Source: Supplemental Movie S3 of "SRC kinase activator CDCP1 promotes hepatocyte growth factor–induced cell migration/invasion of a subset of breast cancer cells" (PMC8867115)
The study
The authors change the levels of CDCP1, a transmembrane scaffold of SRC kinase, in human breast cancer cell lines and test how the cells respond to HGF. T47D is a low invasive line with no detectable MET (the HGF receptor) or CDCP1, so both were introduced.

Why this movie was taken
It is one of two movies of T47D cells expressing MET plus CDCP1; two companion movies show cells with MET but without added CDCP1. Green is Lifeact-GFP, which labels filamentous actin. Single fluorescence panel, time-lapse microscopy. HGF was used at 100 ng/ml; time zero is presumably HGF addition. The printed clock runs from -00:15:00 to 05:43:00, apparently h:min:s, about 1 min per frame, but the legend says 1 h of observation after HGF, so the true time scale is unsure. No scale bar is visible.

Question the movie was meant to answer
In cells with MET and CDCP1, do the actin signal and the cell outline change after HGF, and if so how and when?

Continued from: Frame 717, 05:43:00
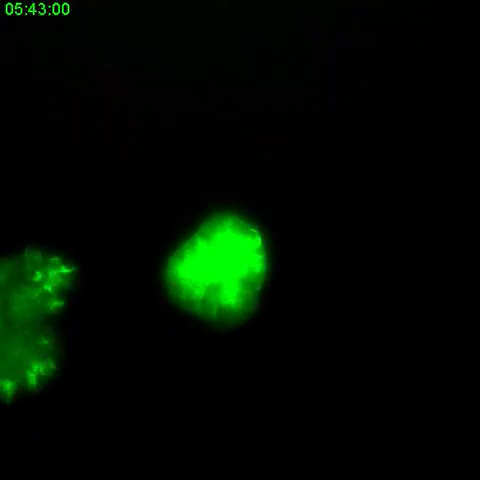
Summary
MET, the HGF receptor, can drive actin assembly through PI3K, RAS, Rac and Arp2/3. CDCP1 holds SRC at the membrane and could strengthen that output, though only Lifeact-labelled F-actin is visible here. From -00:15 to 00:00, the rounded central island, probably several joined T47D cells, turns over small actin patches without spreading. From 00:01 to 00:04, bright ridges and loops appear in about four territories, resembling dorsal ruffles. By 00:06 they compact and one loop tightens; by 00:12 they merge while the periphery dims, and most disperse by 00:23. From about 00:21, assembly also appears at the margin. Pointed processes form by 01:33, one survives with remodelling past 03:03, and the outline is rounded by 03:25, although marginal ruffles reach past it again from 03:45. Actin pulses continue to 05:38, probably through local Arp2/3 assembly and cofilin disassembly, without broad spreading or clear scattering. The views at 05:37 and from 05:39 show other cells, so they are not part of this time course.

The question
Largely yes for actin; only local changes for the outline. Actin contrast exceeds its baseline by 00:01 and peaks at about 2.5 times it by 00:05. The bright outline draws in briefly, its area about 15% below baseline at 00:15, and recovers by 00:20; dimming or focus may contribute. Later come a small protrusion (00:25 to 00:28), a brief sheet (00:37) and pointed processes, but no lasting gain in area. The field jumps at 00:00 in all four movies, which supports zero as HGF addition, but there is no mock addition. MET-only islands also ruffle, starting at 00:03 to 00:05 rather than 00:01 to 00:02, and also do not spread broadly. CDCP1 is thus not needed for ruffling, but may hasten and prolong it; two islands per condition, with different focus and brightness, leave this tentative. The MET-only clocks end at 06:00, six times the stated hour, so each clock minute may be 10 s; the order holds either way.

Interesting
First, actin bursts recur at favoured sites, for example on one flank from 00:48 to 04:33, and late actin keeps turning over faster in both CDCP1 movies than in the MET-only pair, where it settles. CDCP1 and SRC may sustain local signalling; in kidney cells CDCP1 binds MET and is needed for HGF-induced protrusions [PMC7893822]. The CDCP1 pair was also more restless before HGF, so some of this may be basal. I am fairly sure of the recurrence, unsure of the cause. Rac and SRC biosensors, with MET or SRC inhibitors added mid-movie, would test this.

Second, actin rings form and shrink, as at 00:04 to 00:06. They may be circular ruffles that take up fluid and MET; blebs could explain some marginal rings. Confidence is moderate for ruffles, low for uptake. Fluorescent dextran, labelled MET and volumetric imaging would separate these.

Third, processes extend but withdraw, and the body keeps its clefts at 05:18 to 05:36. Weak adhesion or intact junctions may limit spreading despite continuing actin assembly. Confidence is low to moderate. Paxillin and E-cadherin markers, different matrix coatings and myosin II inhibition would test this.

